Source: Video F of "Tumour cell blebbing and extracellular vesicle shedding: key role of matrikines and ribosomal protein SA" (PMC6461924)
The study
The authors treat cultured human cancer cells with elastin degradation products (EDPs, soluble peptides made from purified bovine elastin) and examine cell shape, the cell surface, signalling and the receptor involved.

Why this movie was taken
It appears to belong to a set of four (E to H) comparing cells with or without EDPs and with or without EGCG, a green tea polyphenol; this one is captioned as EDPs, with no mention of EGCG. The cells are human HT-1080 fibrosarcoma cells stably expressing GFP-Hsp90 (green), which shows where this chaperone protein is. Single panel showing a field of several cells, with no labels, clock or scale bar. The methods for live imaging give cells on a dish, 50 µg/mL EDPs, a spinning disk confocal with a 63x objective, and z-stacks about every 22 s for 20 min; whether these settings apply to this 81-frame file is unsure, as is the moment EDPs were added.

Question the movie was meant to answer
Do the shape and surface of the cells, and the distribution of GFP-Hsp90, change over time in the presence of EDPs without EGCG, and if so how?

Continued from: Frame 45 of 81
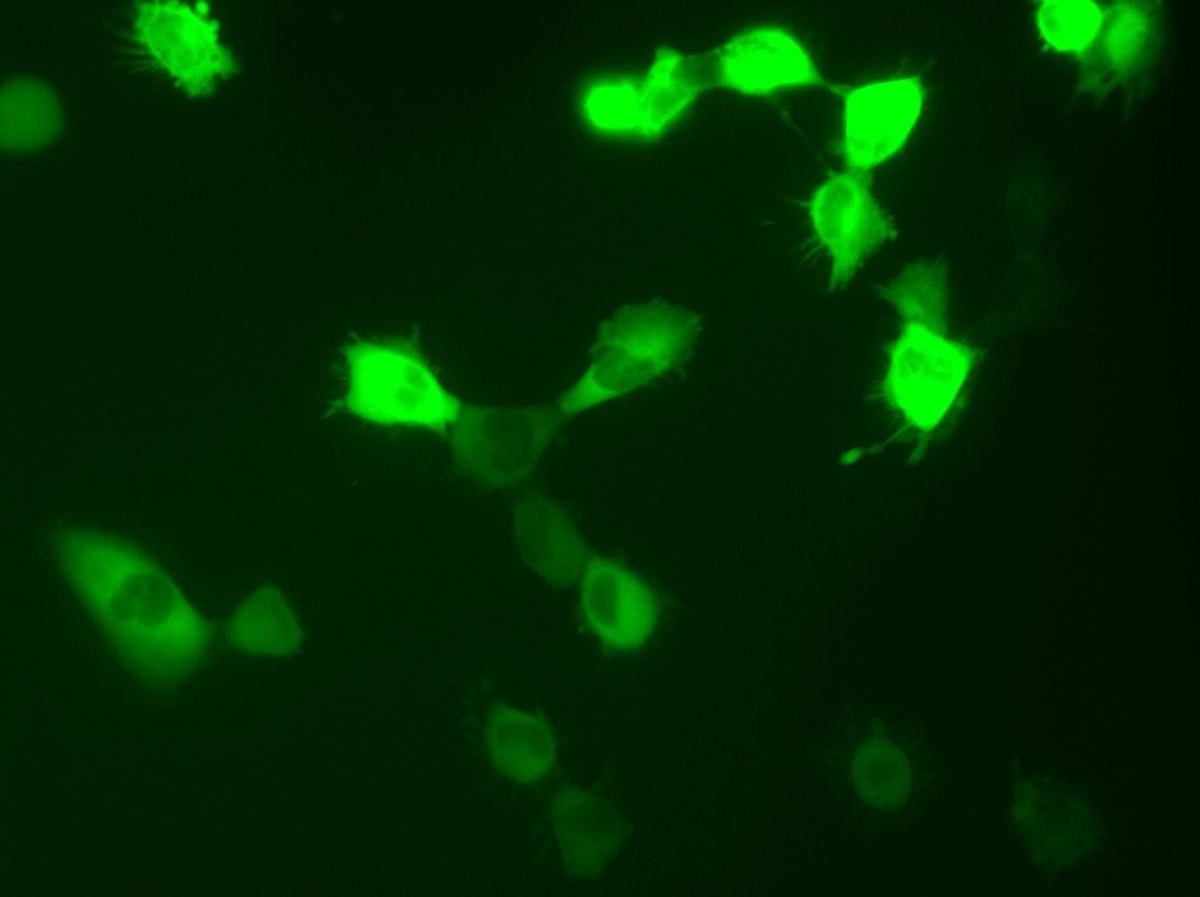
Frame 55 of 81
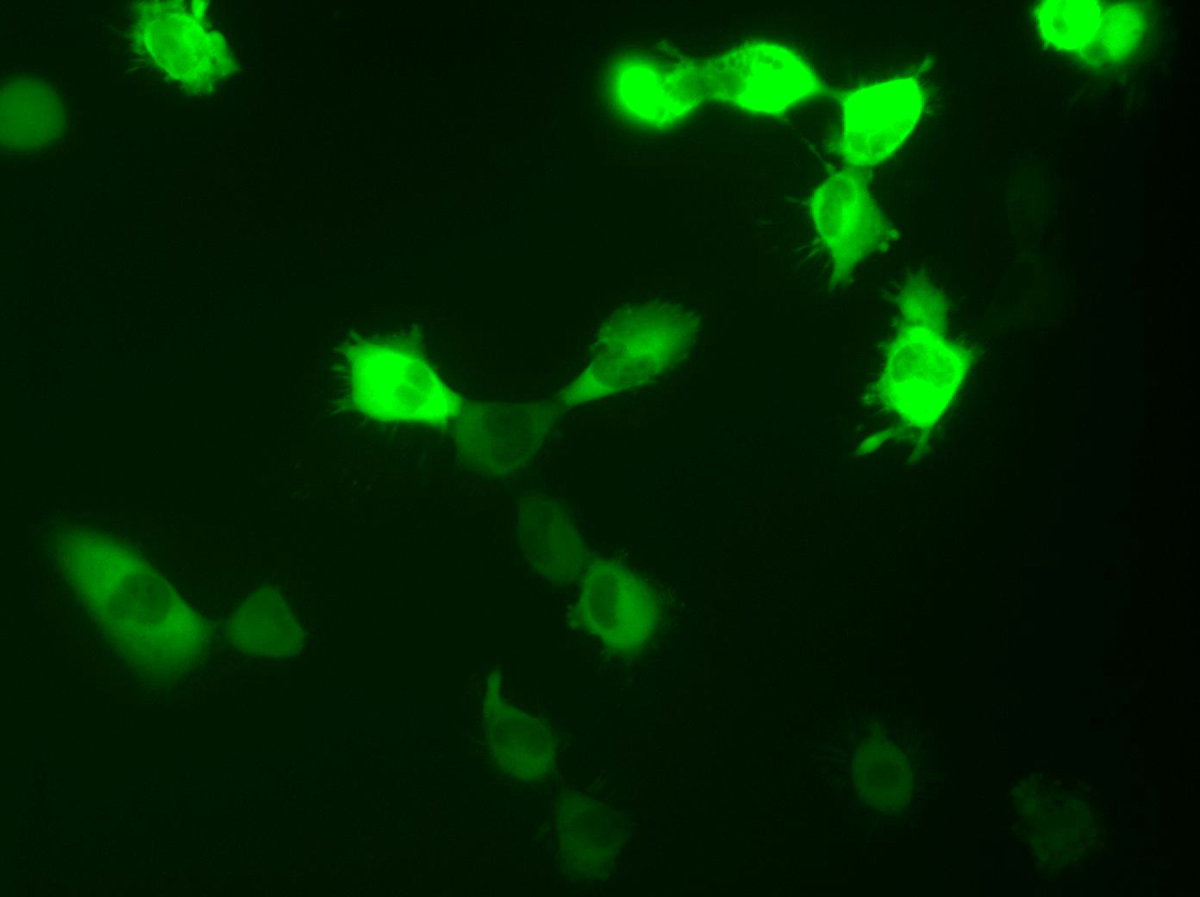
The strongly contracted cells keep drawing in, now steadily rather than by sudden recoil. The multinucleate body's free-end lobe is hauled toward its partner, shortening the region between them. The lobes are still joined, so one cell or a tight cluster both remain possible. The outer cell of the upper cluster rounds up, leaving fainter streaks, probably retraction fibres. In the vacuolated cell below the small spiky one, the jagged upper lobe that had held finally narrows, and the process with the swollen tip shortens and thickens. The large spindle cell narrows a little more.

Small round bumps now come and go within a few frames at the margins of the small spiky cell and of the rounded cell below the bridge. They may be small membrane blebs, driven out by pressure where the membrane detaches from its cortex, although cytoplasm beading along fibres is possible.

The low-expressing rounded cell near the lower edge re-extends: from about frame 47 it steadily builds a tapered process where only faint fibres lay, probably by cytoplasm re-entering them or by actin-driven protrusion.

GFP-Hsp90 remains cytoplasmic. The vacuolated cell's nucleus is clearer again, which supports the overlying-cytoplasm explanation and argues against nuclear import.

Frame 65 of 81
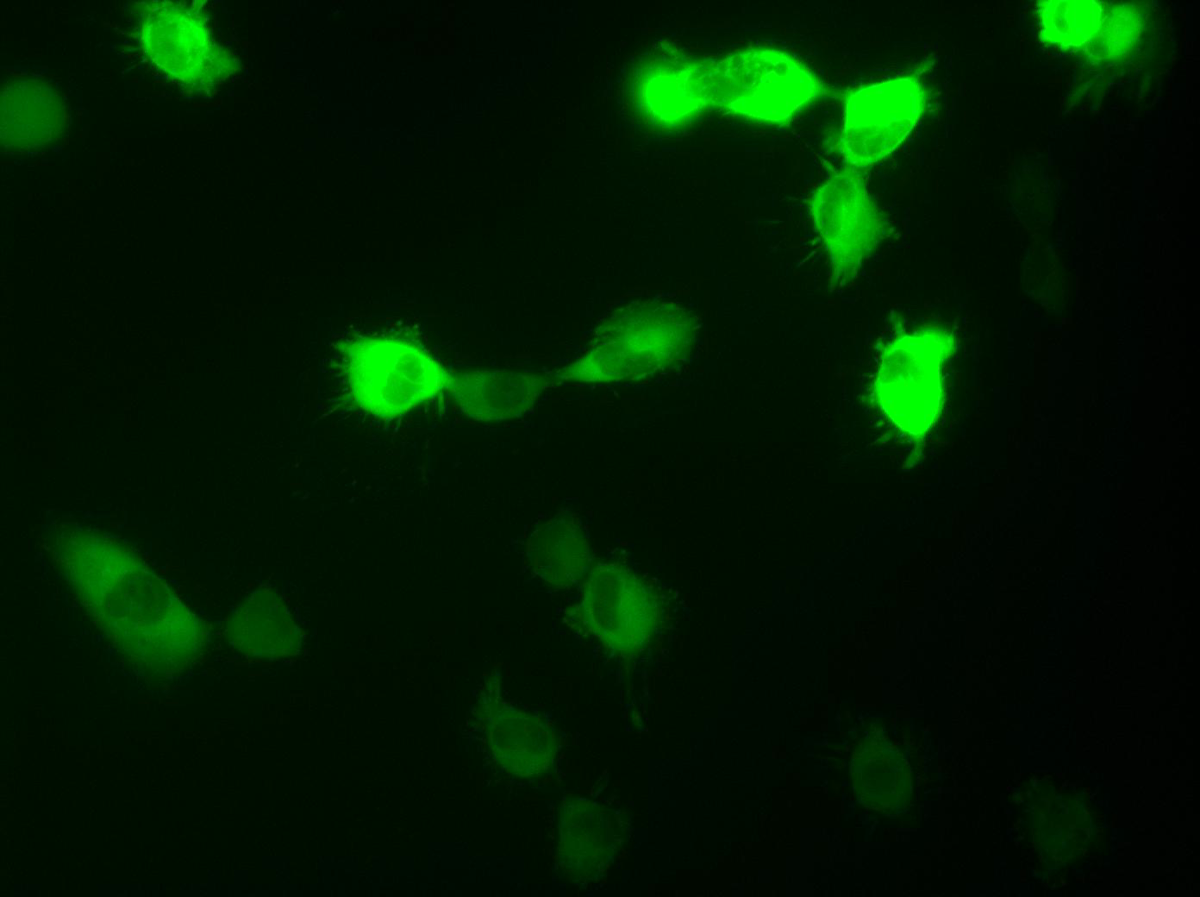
Contractile tension pulling neighbours against each other is again released when their contacts fail. Between frames 62 and 63, the low-expressing cell linking the oval and tapered cells separates from the dim cell beneath it. The linking cell snaps into an almost straight bridge, while the lower cell recoils the opposite way and rounds. Such opposed recoil supports the shared-tension explanation from frame 45.

The vacuolated cell below the small spiky one collapses in two jumps. At frame 60 it loses its outer corner just as a very faint neighbour pulls back, probably through a broken contact; one frame later its jagged upper lobe is drawn into the body. The multinucleate body's free-end lobe creeps further inward. The large spindle cell has nearly stopped narrowing.

The dim cell near the lower edge keeps its new process, which splays into several strands and by frame 65 partly regathers, so that re-extension persists. The rounded cell above gains a thin process with a swollen tip, either a filling fibre or a new protrusion, while the bumps on its margin keep changing.

GFP-Hsp90 brightens and saturates in the collapsed vacuolated cell, as thickening predicts; the oval and bridging cells' nuclei stay darker.

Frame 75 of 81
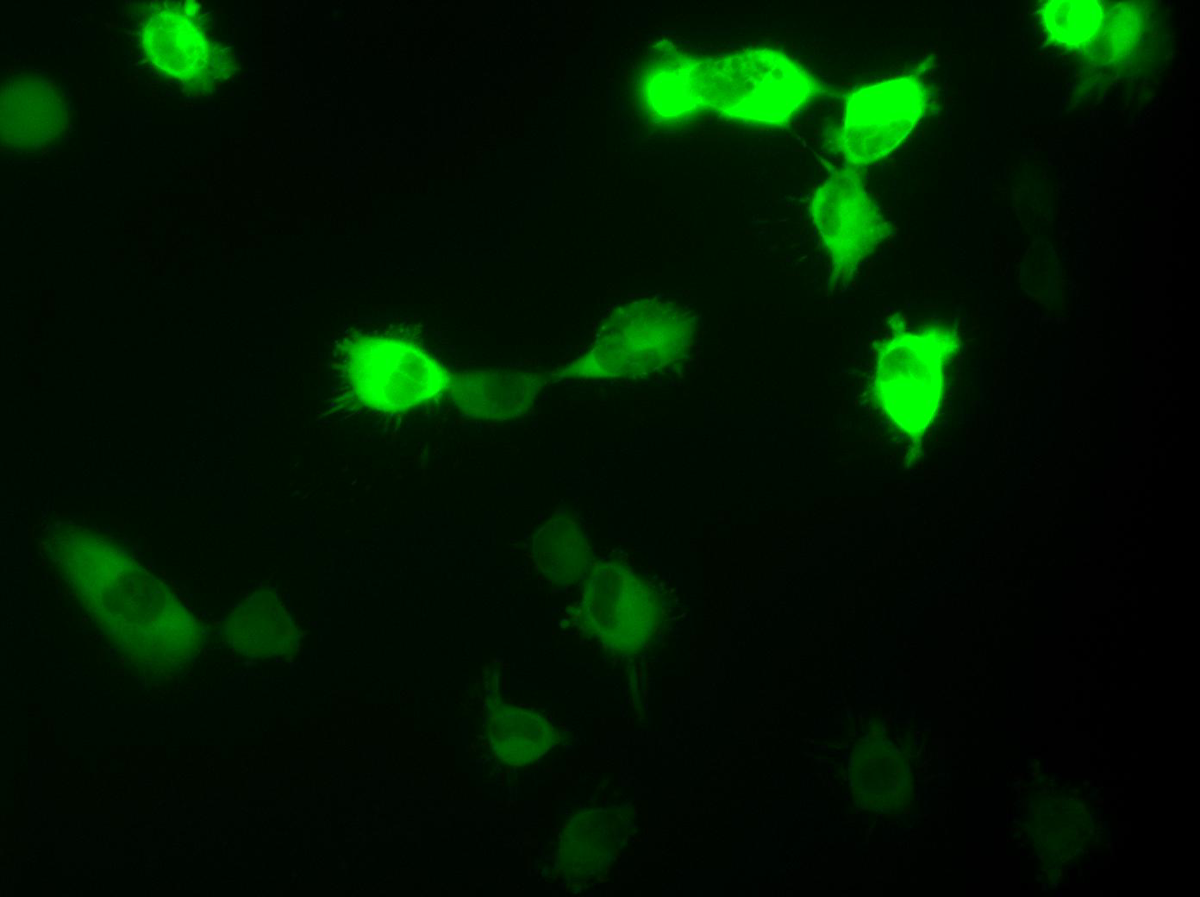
Most cells have settled into a compact, contracted state that still keeps some anchorage, but one more contact fails. The thin link between the dim rounded cell near the lower edge and the cell beneath it is visible to about frame 70 and gone by frame 72. Over the same frames the dim cell draws in its underside and forms a second pointed corner, while the lower cell's facing corner recedes, again as expected when shared tension is released. The bridging cell stays straight between the oval and tapered cells, so those contacts still carry load. The large spindle cell stays narrow and almost steady.

Small protrusions keep remodelling. The dim cell's older process narrows but persists. The rounded cell above it loses its process's swollen tip without the strand extending, which favours cytoplasm moving through a retraction fibre over migration. Round bumps along this cell's margin still appear and vanish between frames, one as briefly as frame 71, and are probably small blebs.

Crisper fringes on the tapered and oval cells may be focal.

GFP-Hsp90 stays cytoplasmic: the collapsed vacuolated cell's nuclear region is darker than its saturated body, giving no sign of nuclear import.

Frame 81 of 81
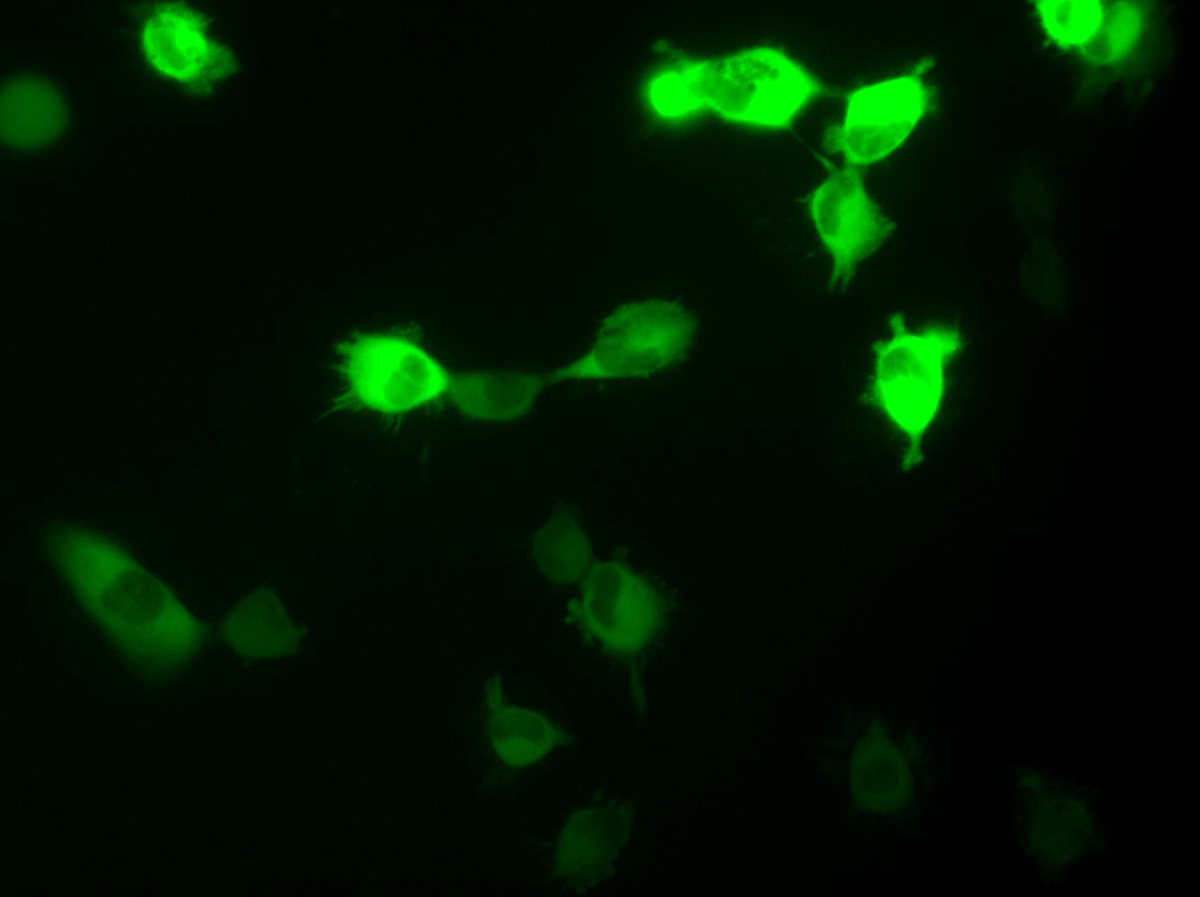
The contracted cells hold a near-steady shape to the end, so inward tension and the remaining adhesions and contacts are probably close to balance. The bridge between the oval and tapered cells stays intact, and no rounded cell respreads its body. The multinucleate body's free-end lobe creeps only slightly closer to its partner.

Small edges still remodel: the collapsed vacuolated cell's tail tip becomes more ragged and splayed, and a very faint cell at the edge of the field puts out and withdraws blunt projections from frame to frame. These cells therefore keep some dynamic protrusion, possibly blebbing, without evident migration.

Over the whole movie every cell that can be outlined reliably loses spread area: the oval cell keeps about a quarter of it, the large spindle cell about half, the tapered cell about two thirds. GFP-Hsp90 remains largely cytoplasmic; in the spindle cell, whose nucleus stays visible throughout, the nuclear signal falls slightly relative to cytoplasm. Thickness and saturation still prevent a firm claim of Hsp90 recruitment to protrusions. Cells in the companion field without EDPs also contract, so this shape change cannot be assigned to EDPs; light stress could contribute.

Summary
These HT-1080 cells hold their shape by balancing inward tension, probably actomyosin-driven, against adhesions to the dish and attachments to neighbours. At frame 1 most are spread, with ruffled or spiky margins. By frames 11–18 the oval cell, its elongated neighbour and the large teardrop cell are withdrawing. At frame 21 a strand between the elongated and oval cells fails, and both collapse a frame later; by frame 35 the vacuolated and polygonal cells have contracted too. Between frames 38 and 40 the polygonal cell separates from the upper cluster and the long multinucleate body recoils, later forming joined lobes. More contacts fail at frames 59–60, 62–63 and about 71–72, usually with recoil on both sides. By frame 81 the compact cells are nearly steady and none has respread its body. No reliably outlined cell escapes: the oval cell keeps about 25% of its frame 2 area, the teardrop cell, now a spindle, about 53%, and the tapered cell about 68%. Frame numbers are the only reliable times, because the interval is uncertain.

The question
Partly answered. Cell shape clearly changes, with six outlined cells losing about 32–75% of their area. The surface changes from broad folds and ruffles to radiating spikes, probably mostly retraction fibres, plus small round bumps that come and go. GFP-Hsp90 stays largely cytoplasmic, with no sustained nuclear entry; it brightens in collapsed bodies, but thickness explains this, and saturation prevents a test of recruitment to edges.

The companion movies argue against a simple EDP effect. In the field without EDPs, seven of eight outlined cells lost about 32–69%, more gradually for most (its first frame repeats its last, so it was read from frame 2). With EGCG alone, five of six lost about 49–70%. With EGCG and EDPs, five of six lost only 12–26%. With one field each, different cells and uncertain time of addition, contraction itself is not specific to EDPs, and the movie cannot show whether EDPs made it faster or EGCG's absence mattered.

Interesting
1. Neighbours recoil apart when contacts break (frames 21–22, 38–40, 59–60, 62–63, 71–72), so one cell's contraction may trigger another's. The opposed recoil is convincing; the triggering is a guess. Laser-cut a contact, or compare isolated with touching cells using traction microscopy, with and without blebbistatin.

2. Cells contract even without EDPs, so something shared by the recordings may drive it. In other fibroblasts, fluorescence excitation weakens traction before visible shape change (PMC4686977), so failing adhesion rather than rising contractility could be the cause here. Confidence is moderate for a shared cause, low for light. Repeat with and without EDPs in cells left dark until the end and at several light doses, while imaging paxillin and measuring traction.

3. Round bumps on the small spiky cell (frames 55–57) and the rounded cell below the bridge (frames 54–55 and 71) appear and vanish within one to three frames, which favours small blebs over fixed fibre stumps. Bleb retraction takes about 1–2 min in other work (PMC4632591), but the interval here is unsure. The ring of large blebs in the companion movie of reversible blebbing with EDPs is not seen here, and one cell with EGCG alone also shows such bumps. Image a membrane marker with an actin marker faster: new blebs should initially lack cortical actin, and ROCK inhibition should reduce them.

